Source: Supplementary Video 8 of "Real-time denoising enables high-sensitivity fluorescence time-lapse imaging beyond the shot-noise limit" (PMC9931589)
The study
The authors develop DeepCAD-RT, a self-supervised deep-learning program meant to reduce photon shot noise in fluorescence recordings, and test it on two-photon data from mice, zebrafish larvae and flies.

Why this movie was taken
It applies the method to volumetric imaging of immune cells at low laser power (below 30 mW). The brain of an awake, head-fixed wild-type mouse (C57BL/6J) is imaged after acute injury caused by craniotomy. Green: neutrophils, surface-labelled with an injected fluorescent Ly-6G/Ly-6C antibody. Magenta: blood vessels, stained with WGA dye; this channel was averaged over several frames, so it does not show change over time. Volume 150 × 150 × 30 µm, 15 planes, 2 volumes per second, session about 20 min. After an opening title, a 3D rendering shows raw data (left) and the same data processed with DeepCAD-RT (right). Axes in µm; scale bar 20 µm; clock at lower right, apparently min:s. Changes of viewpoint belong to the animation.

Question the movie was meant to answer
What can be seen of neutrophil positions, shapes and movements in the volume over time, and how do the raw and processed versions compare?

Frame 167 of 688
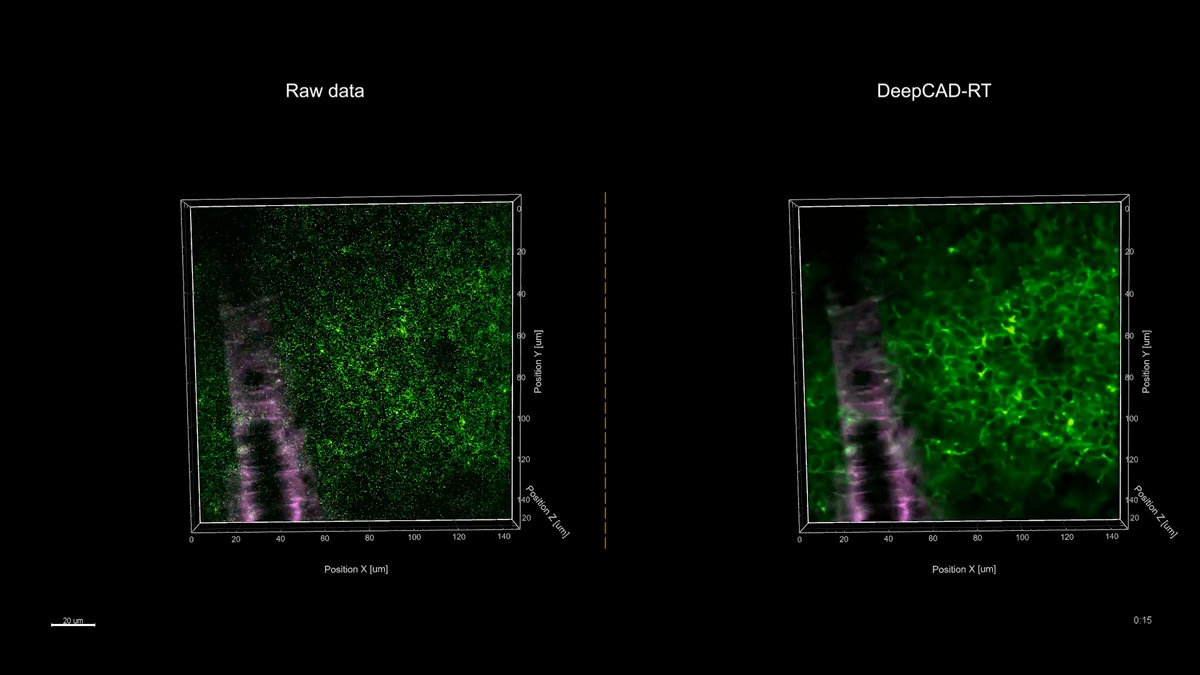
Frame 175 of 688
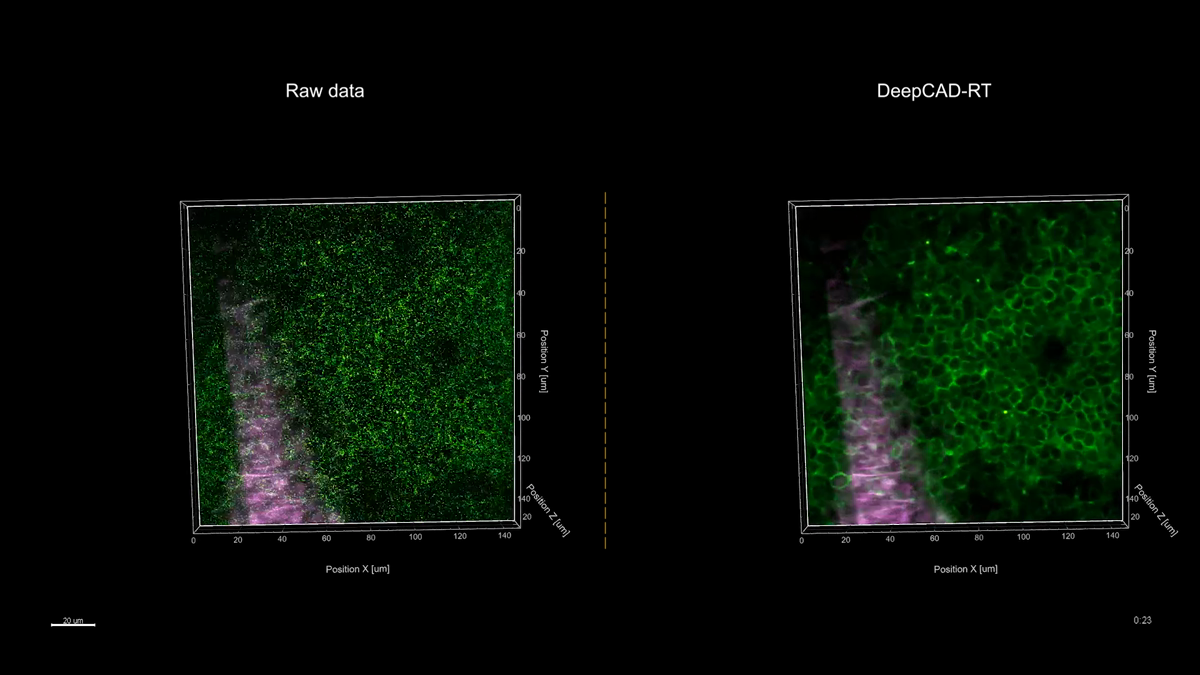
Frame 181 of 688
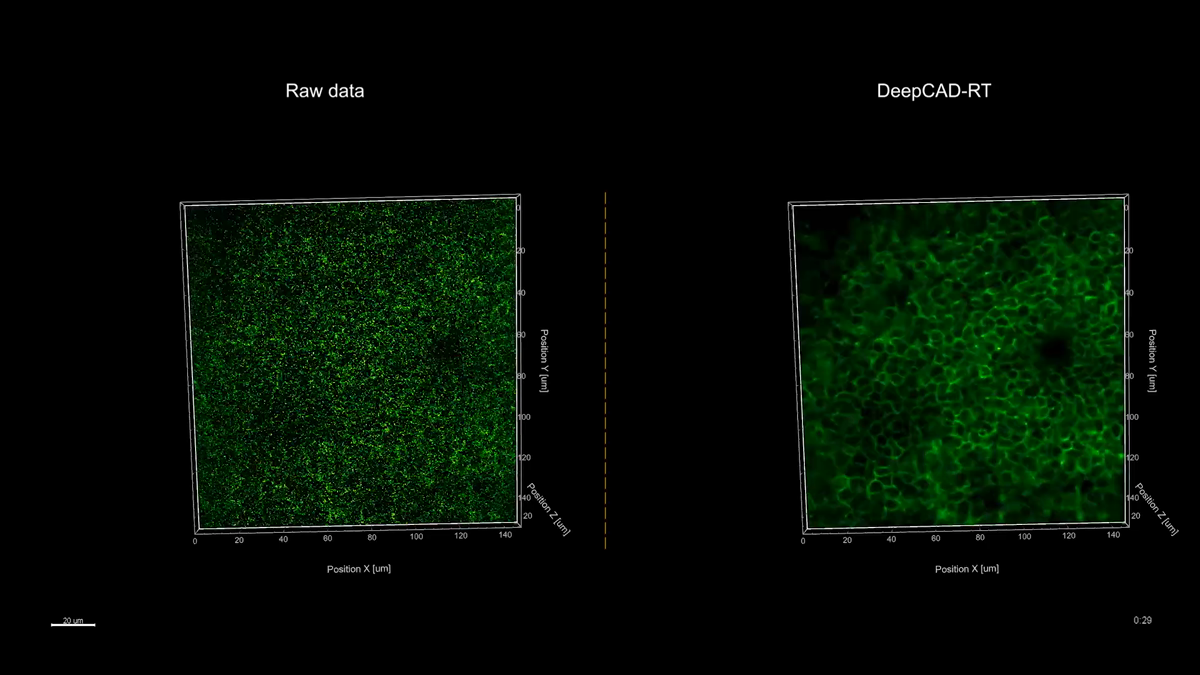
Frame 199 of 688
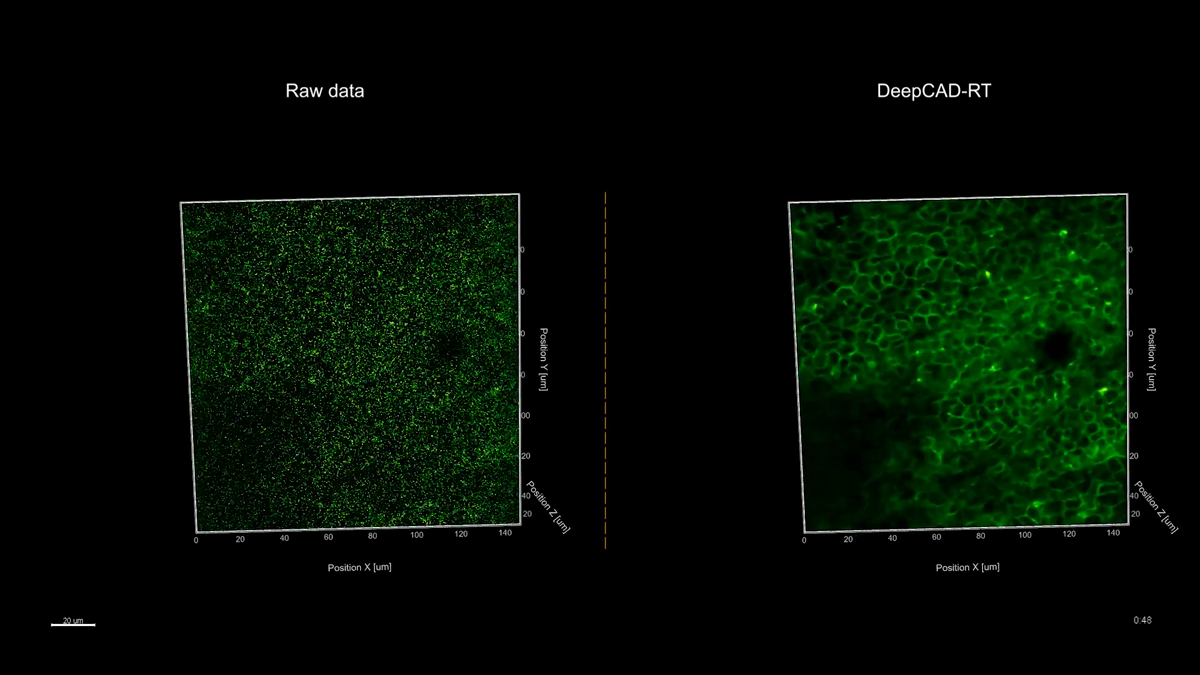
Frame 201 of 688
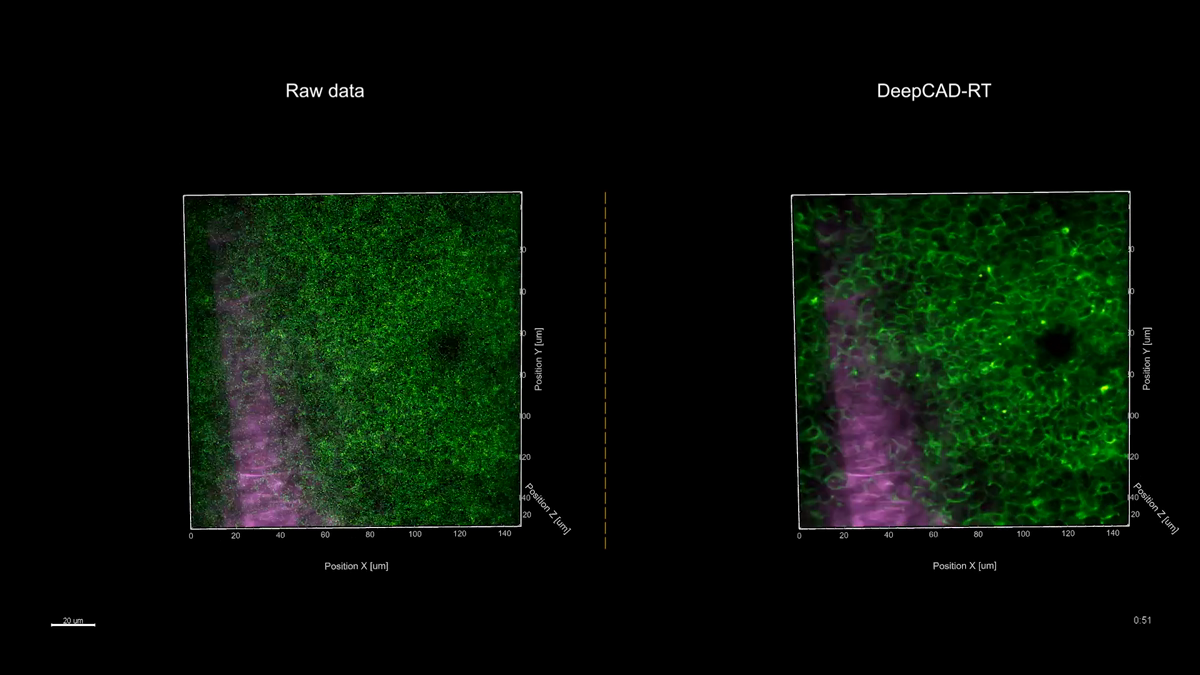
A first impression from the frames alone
Continuous honeycomb of antibody-bright rims around dark centres, 5–8 µm across. Seen: as the view steps out of the lumen, scattered bright bodies give way to an almost continuous sheet of closed, touching rims in the processed volume. Smoothed raw data share the fine pattern. Known: migrating neutrophils are usually irregular or elongated and separate. Mouse red cells are about 6 µm wide, and microglia form honeycombs around glia limitans astrocytes after meningeal compression injury. Inference: the sheet could be packed, rounded neutrophils, antibody-filled spaces between extravasated red cells or meningeal cells, or a glia limitans reaction. If it is not neutrophils, most of the label here does not report the cells named in the title.

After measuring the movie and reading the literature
Green honeycomb is packed white cells, already printed
Around a vessel in an injured mouse brain, the neutrophil antibody outlines hundreds of tightly packed compartments about 7 micrometres wide, and the paper's own figures print this honeycomb and show it loosening into separate, sometimes tailed cells, as expected of packed white blood cells, although their identity was never tested directly.

No reporter, isotype or red-cell control exists for this movie, so what the cells are is inferred, not shown.

The first reader saw a continuous honeycomb of antibody-bright rims and asked whether it could be neutrophils. The honeycomb is real. It fills most of the field as the cut moves through the volume (frames 169-199). The denoiser did not invent it: cells outlined on raw frames alone predict brighter rims in a separate raw frame in 5 of 5 tests, by 11-14 grey levels against about zero for shifted controls. A second denoiser draws the same pattern in Supplementary Fig. 6.

Each of four measured frames holds 385-467 compartments of about 6.7 µm, with a segmentation-dependent range of 5.9-7.2 µm. The pattern changes over about eight optical planes, so it is a multilayer. Pia cells are 30-70 µm wide, which argues against a pial sheet. A microglial honeycomb fits poorly, but the key paper was not open.

Red cells with stained fluid between them were the serious rival. Three findings speak against it. In Supplementary Fig. 6, which appears to show the same volume, the honeycomb has loosened by 615 s; 6 of 6 cells that I picked by eye keep their own rim beside a darker gap, and at least two have a tail or taper. Stained fluid should leave gaps bright. The opened vessel lumen is nearly black in 3 of 3 frames. And simulated packing at the paper's resolution needs cells of about 180 fL; red-cell polyhedra come out at 4.3-4.6 µm.

Some results went the other way. Face-on red discs reproduce the size, though with weaker rims. Compartments look emptier and rounder than Video 6 neutrophils. Depth persistence exceeds the simulation of leukocyte-sized cells. The antibody also binds Ly-6C, so other myeloid cells may contribute. I put packed surface-labelled leukocytes at about 85% and red cells at about 8%.

The source paper already reports this. Fig. 3h prints the honeycomb and its break-up by 988 s, and the text calls it a cluster of neutrophils that diffused over time. In the movie mean green falls about 40-47% while contrast rises, which fits dispersal but also bleaching or label redistribution. Neither Video 6 nor Video 7 shows a honeycomb. The finding is sound, ordinary and published; the only residue is that identity was assumed.

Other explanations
Packed red cells outlined by leaked antibody: ~8%. For: craniotomy bleeds; contracted clots pack red cells into polyhedra (PMC6297136); finest segmentation gives 5.9-6.1 µm; face-on 6.2 x 2 µm discs simulate to 6.5 µm. Against: dark gaps beside 6 of 6 loosened cells picked by eye, and tailed cells; equidimensional red-cell polyhedra simulate to 4.3-4.6 µm; face-on discs need uniform orientation and give centre/rim 0.68; no visible free antibody in plasma.

Arachnoid or pial cell sheet: ~2%. Against: pia cells are 30-70 µm (PMC10511632); many planes of differing pattern; the cells come apart.

Microglial honeycomb at the glia limitans: ~1%. Against: surface antibody would have to label microglia; the closed units separate into cells. The key paper (PMC3930079) was not open, so spacing was not compared.

Denoiser artefact: <1%. Against: raw-only held-out test 5 of 5; a second denoiser agrees.

Unidentified other labelled tissue cells: ~3%. No test separates them from leukocytes.

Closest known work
PMC9931589 (source, opened): same structure, printed in Fig. 3h and Supplementary Fig. 6 and interpreted as a neutrophil cluster that diffuses. Left as new: only the size, layering and raw-data checks. PMC10777075 (opened at passages): crowded membrane-labelled mouse neutrophils resolved singly in vitro; states that intravital two-photon often cannot separate cells in such clusters; not brain. PMC6297136 (opened at passages): polyhedral red cells in contracted clots in vitro; similar packing, different cells. PMC10511632 (opened at passages): leptomeningeal cell outlines in vivo, 30-70 µm in pia, far larger. PMC9190083, PMC7753044, PMC5854356 (openings only): intravital neutrophils in mouse brain; no honeycomb in the openings. PMC3930079: tried, not open.

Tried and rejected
My first version gave red cells ~25%; opening the Supplementary Fig. 6 image lowered this. Power-spectrum spacing: broad low-frequency power (13-23 µm), no clean peak, not used. Interior/rim ratio of Video 6 objects (1.16, n=104): biased by mask edges, not compared with the honeycomb; their size (n=235, median 7.8 µm, IQR 5.9-9.5) overlaps it. Slit-like compartments as edge-on red cells: seen by eye, but few and segmentation-dependent. Whether the layer lies above or below the vessel: not readable from the rendering. The dark hole (~13 µm, same xy through the planes) was not identified. Loss of green over time: bleaching, dispersal and label redistribution not separated. The clock crop failed.

